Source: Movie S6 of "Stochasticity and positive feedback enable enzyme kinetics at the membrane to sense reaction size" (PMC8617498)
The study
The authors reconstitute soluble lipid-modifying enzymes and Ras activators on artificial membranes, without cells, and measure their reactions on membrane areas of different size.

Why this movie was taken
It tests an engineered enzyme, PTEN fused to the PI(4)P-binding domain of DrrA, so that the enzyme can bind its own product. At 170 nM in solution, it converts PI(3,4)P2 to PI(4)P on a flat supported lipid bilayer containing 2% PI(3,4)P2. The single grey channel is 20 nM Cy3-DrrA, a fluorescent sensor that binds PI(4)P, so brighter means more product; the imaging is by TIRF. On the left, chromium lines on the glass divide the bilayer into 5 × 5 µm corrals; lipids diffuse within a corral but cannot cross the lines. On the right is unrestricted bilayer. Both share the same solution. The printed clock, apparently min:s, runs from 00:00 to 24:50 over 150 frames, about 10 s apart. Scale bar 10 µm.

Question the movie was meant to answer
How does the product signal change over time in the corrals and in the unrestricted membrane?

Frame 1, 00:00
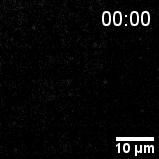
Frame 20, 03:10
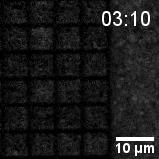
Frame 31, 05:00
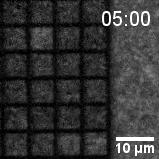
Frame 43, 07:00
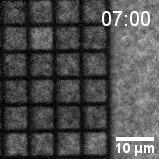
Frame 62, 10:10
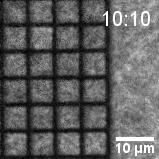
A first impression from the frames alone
Most corrals lag the open bilayer together, with little scatter, although both share the same solution. Seen: the open bilayer overtakes the average corral near 01:30, is about 1.5 times as bright at 05:00 and stops climbing fast near 07:45, while the corrals keep rising until about 10:10. Scaled to each side's first plateau, half signal comes at about 04:40 on open bilayer and about 05:35 in the average corral. Most corrals fall between about 5.3 and 6.2 min, and none stays dark or switches abruptly. Established: enzyme landing per unit area should not depend on compartment size, so averaged kinetics alone predict no delay. Inference: if rare first landings alone caused the delay, corrals should scatter more and some should start much earlier. A shared slowing suggests confinement also lowers the average feedback gain, for example because an enzyme and its product in a small area are lost together before they can recruit more enzyme, whereas open bilayer pools rare productive bursts. A grid-wide membrane difference is the main alternative.

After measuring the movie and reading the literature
Small membrane patches react late, nearly in step
An enzyme that binds its own product finished half its reaction 13-20% later on 23 of 24 small fenced membrane patches than on the open membrane beside them, as the source paper already reports; why the patches lag so uniformly is untested.

What could not be tested comes first: the enzyme is not imaged, corral size does not vary in this movie, and PTEN without DrrA was not run at matched speed. No cause of the lag is therefore shown here.

The lag itself is real. The enzyme removes a phosphate from a membrane lipid and then binds the lipid it has made, so product should recruit more enzyme. Half signal comes at 4.7 min on open bilayer and 5.6 min in corrals; 23 of 24 corrals are later than every open tile, with half-times differing by about 6%. Depending on the plateau chosen, the lag is 13-20% (37). One bright corral runs early, and raw signal before normalisation scatters more, 17% at 5:00 (37). The timing method would have seen a 20% spread (37). At the same product level, 21-24 of 24 corrals run slower until the open side saturates (21), so this is slower running rather than late starting.

Two other feedback enzymes repeat it, 24 of 24 corrals each, with lags of 57% and 36%. The controls are weaker support than I would like: one clearly lacks a lag but shifts slightly the other way, one is unclear and one is too noisy (22, 37).

None of this is new. Fig. 3C plots this experiment (8), Fig. S2E shows single corrals (19, 30), and the text says, for PTEN, that corrals vary little and are consistently slower (9). Reduced feedback efficiency in small areas is the authors' explanation (17, 18).

One point may be left over. The authors blame random enzyme numbers, simulated in patches of at most 1 square micrometre against 25 in the experiment (26). They note that the simulated spread in start times is too wide and soften it with solution catalysis (18, 20). In my hybrid version of their scheme, the lag almost vanishes at 25 square micrometres with their parameters (31). In a random scan, all 194 cases with lags of 15-80% had at least 18% scatter; the movies show 3-6% (34, 37). A further effect shared by all corrals may therefore contribute. Loss of bound enzyme at chromium edges and a membrane difference across the grid are candidates; neither is tested.

Evidence against pressing this: Fig. S2E shows wider scatter for this very enzyme (30); beads show a size effect without edges (9); plateau brightness does not follow the lag between movies (22) and only weakly, not significantly, within this one (21); and my scan is spatially uniform, uses coarse steps that may understate lag by several points, and leaves out dimerisation, which is known to widen corral variation for PIP5K (32). I score the finding as already in the source paper, with a modest open question about its mechanism.

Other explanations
Not mutually exclusive. (1) Authors' copy-number mechanism alone, about 0.4. For: feedback requirement, beads, competition (9, 10). Against: lag/scatter mismatch (31, 34). Strong caveat: Fig. S2E, same enzyme, 100 corrals, shows clearly broader scatter with slow stragglers (30), so this 24-corral field understates it. (2) Grid-wide membrane difference amplified by feedback, about 0.3. For: plateau ratio corral/open 0.83 (S6), 0.74 (S2); S3 shows a real corral/open difference without feedback; three brightest corrals have half-times 4.8-5.3 vs 5.73 min for the others (21). Against: ratio 1.04 in S7, which lags 36%; 0.85-0.86 in S3/S5 with little or no lag (22); half-time against plateau over all 24 is not significant (rho -0.35, p 0.096; 21). (3) Enzyme loss at chromium edges, about 0.2, untested. For: would give a shared lag; less processive SOScat has no size effect (10). Against: beads show the effect without edges (9). (4) Rare first landings alone, about 0.03: no dark or abrupt corrals, gap grows with progress. (5) Display, illumination or bleaching artefact as the cause, about 0.05: drift moves the lag between 13 and 20% but does not remove it.

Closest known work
Nearest: PMC8617498 (source, opened): same movie, lag and low scatter reported; what is left is only the comparison of lag with scatter at real corral area, which I did not find there. PMC9470164 (passages opened, 32): PIP5K in 5x5 um corrals has strongly varied trajectories through dimerisation, and little variation in a dimer mutant; passages read give no corral-versus-open lag. PMC11405805 (searched, 33): no corral result found. PMC4687633, PMC7048775, PMC5813967 (abstracts only, 25, 27): size sensing by clustering theory; PTEN feedback on supported membranes. The 2019 Hansen geometry-sensing paper was not found in search (35) and was not opened.

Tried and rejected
First landings alone: rejected, gap grows with progress (21). Substrate shortage as a general cause: disfavoured by S7 and S3 (22). Gradient in the open sheet near the grid: none (4.65-4.71 min; 21). Gradient across corral columns: none consistent; toward the open side S6 gets slightly later (33.5 to 34.4 frames), S2 earlier (15.7 to 14.6) and S7 earlier (22.5 to 21.9), so fields are not perfectly uniform (37). Scatter hidden by the method: rejected (37). Limits of my scan: coarse time steps make some low-noise cases read lags down to about -8%, so simulated lags may be several points too low; cases with over 2% unfinished patches were dropped; at lags beyond 80%, outside the observed range, CV fell as low as 13.5% (34). My first submission wrongly said all lags of 15% or more needed 18% scatter; that holds only for 15-80%.

